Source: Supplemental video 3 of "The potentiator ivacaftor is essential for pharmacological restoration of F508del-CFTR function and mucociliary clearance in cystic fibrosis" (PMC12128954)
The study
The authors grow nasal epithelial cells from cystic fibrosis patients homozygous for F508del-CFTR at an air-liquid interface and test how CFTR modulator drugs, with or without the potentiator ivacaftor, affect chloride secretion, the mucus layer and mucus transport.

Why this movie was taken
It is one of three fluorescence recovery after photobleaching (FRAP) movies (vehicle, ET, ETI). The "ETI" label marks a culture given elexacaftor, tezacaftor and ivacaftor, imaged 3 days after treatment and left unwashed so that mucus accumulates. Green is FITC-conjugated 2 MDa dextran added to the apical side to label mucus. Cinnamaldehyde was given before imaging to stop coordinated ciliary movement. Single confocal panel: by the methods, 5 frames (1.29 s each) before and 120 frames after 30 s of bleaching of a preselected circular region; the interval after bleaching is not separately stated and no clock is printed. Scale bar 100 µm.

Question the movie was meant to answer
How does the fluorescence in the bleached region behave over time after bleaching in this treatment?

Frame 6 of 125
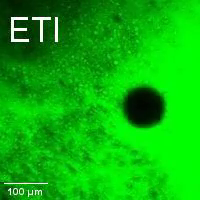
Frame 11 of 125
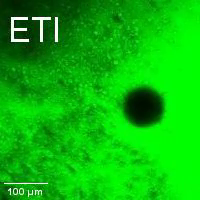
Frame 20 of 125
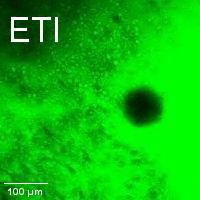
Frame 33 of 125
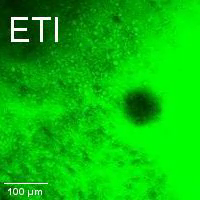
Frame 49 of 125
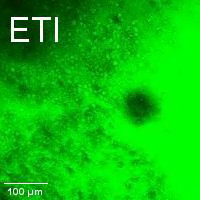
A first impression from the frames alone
Large dextran refills the ETI disc at close to its expected free rate in water. Seen: the rim softens by frame 11, the core rises by frames 33-49, and by frame 125 the disc has regained about 84% of its displayed loss and its centre about 73%, still rising. Earlier notes give about 10% for vehicle and 44% for ET over the same frames. Known: CFTR-driven secretion hydrates mucins, and a looser mesh hinders a 2 MDa coil less. Inference: the probe meets little hindrance in the plane sampled. The vehicle-ET-ETI ordering suggests that the potentiator adds to the effect of the correctors on mucus permeability, not only on current. Clipping makes the percentages upper limits, the frame interval is assumed, and there is one field per treatment.

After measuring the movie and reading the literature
Overexposure exaggerates dextran refill in ETI-treated mucus
In the single movie of triple-drug-treated cystic fibrosis mucus a large sugar probe refills the bleached spot fastest, as the paper reports for its groups, but overexposure inflates the 84% figure and a match to free movement in water is untested.

Cystic fibrosis mucus is too concentrated and should slow a 2 MDa dextran coil. The movie asks whether that probe returns to a bleached spot after elexacaftor/tezacaftor/ivacaftor (ETI).

What cannot be tested comes first. There is one disc per treatment, no buffer calibration, no unsaturated repeat and no recorded interval. 'Close to the free rate in water' is therefore untested.

The observation is real. The one ETI disc regains 84% of its displayed loss, against 44% in the one ET disc and 10% in the one vehicle disc. Its centre regains 71-77%, depending on the circle drawn. No frames are spliced or repeated.

The percentage is inflated. Every pixel of the ETI disc was saturated before bleaching. A clipped diffusion-and-flow model puts the pool about 1.5 times above the display limit, which lowers recovery to about 53% in ETI and 34% in ET. These are model values: residuals are 11-14 grey levels, the vehicle fit is poor, and the synthetic check used the same model.

Fitted diffusion is about 5-6.5 µm2/s in ETI and 2.5-3 in ET, or 4.5-6.9 and 1.9-3.1 under stress tests. For an assumed 27-38 nm coil, water would give 6.5-12. The best fit is about 0.4-0.8 of free; the full span reaches 1.06, and one published measurement implies a much lower solution value. Mild hindrance is plausible, no more.

Refill is lopsided in two of three movies. In ET the rim dims on the left and brightens on the right, and one of five tracked patches moves with the fitted flow; four hardly move. In ETI a brightness gradient explains the asymmetry almost as well, and specks in the disc stay nearly still. Flow adds only about four points to modelled recovery.

The source paper already plots the main result: about 40% vehicle, 44% ET, 77% ETI in three donors, with vehicle and ET not different (Fig 4B; Fig S2A). This speaks against the reader's graded ordering. The vehicle movie lies below every plotted vehicle value, so the step from 10% to 44% reflects an unrepresentative field. The paper finds correctors alone without effect on recovery; an earlier bead study found single correctors lower viscosity and the triple lower still, so that point is unsettled elsewhere. That hydration is the cause is the paper's inference and is not tested by this movie.

Verdict: a real and already reported effect, shown here in one field with an inflated size and an unproved comparison with water. What remains is a methodological caution: check saturation and drift before reading recovery as viscosity.

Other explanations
1. Clipping alone creates the ordering. Against: ET and vehicle are little clipped, and with clipping modelled ETI still exceeds ET (53% v 34%, D about twofold). It inflates the size, not the order. 5%.
2. Bulk flow is the main cause of refill. For: in ET, intensity just outside the disc falls on the left (233 to 211) and lower left (220 to 195) and rises on the right (220 to 235); and 1 of 5 tracked ET patches, at the upper right of the pool, moved steadily 6 px left and 5 px down (about 0.12 µm/s), the direction of the fitted flow. Against: the other 4 of 5 ET patches moved about 1 px or less; specks inside the ETI disc moved under 1 px over frames 65-122, so anything flowing passes over fixed structure; flow-only model gives 19% and removing flow costs 4 points. Contributor; as main cause 7%.
3. A brightness or depth gradient, not flow, makes refill lopsided. ETI: gradient fits nearly as well (rms 15.7 v 14.3) because the left rim is the pool edge, so ETI flow is unproved (about even). ET: flow fits better (11.3 v 14.0) and has the moving patch. Does not change the ordering.
4. The ETI field samples free dextran-rich liquid rather than mucus gel (probe added in 2 µL; pool beside textured epithelium), or refills from unbleached depth. Cannot be tested from one plane and one field; 25%, compatible with the best explanation.
5. Reversible dark state of FITC or detector recovery. The 4-6% far-field dip is common to all three movies, while vehicle recovers only 10%. 2%.

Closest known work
Nearest: the source, PMC12128954 (opened): same movies, higher ETI recovery, no ET effect. Left as new: only a clipping-aware D and the drift-like asymmetry, both from single fields.
PMC9569604 (opened, passages): F508del bronchial cells, bead tracking in collected surface liquid; 5.07 cP CF, 3.61 tezacaftor, 3.13 elexacaftor, 2.62 triple, 1.72 non-CF. Same direction; differs in ex vivo beads, no ET pair, and single correctors helping.
PMC9746827 (opened, passages): same inverted-culture FRAP with 70 kDa FITC-dextran; fast recovery in untreated CF and non-CF epithelia, nearly none after IL-17/TNF-alpha, isoproterenol restoring only non-CF. Differs in probe size and no ETI; its fast untreated CF recovery differs from the vehicle movie here.
PMC6841743 (opened, passages): 2 MDa dextran slowed fourfold in biofilm by FCS; different material, used as a solution reference.
PMC8830689 (opened, passages): FRAP of 20-70 kDa probes in vitreous; no 2 MDa value.
PMC3928107 (mucus solids): search summary only, not opened.

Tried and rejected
Axisymmetric fit without allowing brightness above the display limit: poor in ETI (D 8.5, rms 21 v 7.5 at 1.5x), so the near-water rate is partly a clipping artefact. Duplicate or spliced frames: none. Whole-field drift as the full cause of spot displacement: too small. Flow alone: 19% recovery. Gamma 0.7-1.4, short bleach, early or late frames: ordering unchanged. Tracking patches for flow: 1 of 5 ET patches moved, ETI specks did not. MCT bead movies 4-6 not opened: no FRAP. No free D for 2 MDa FITC-dextran found in searches.

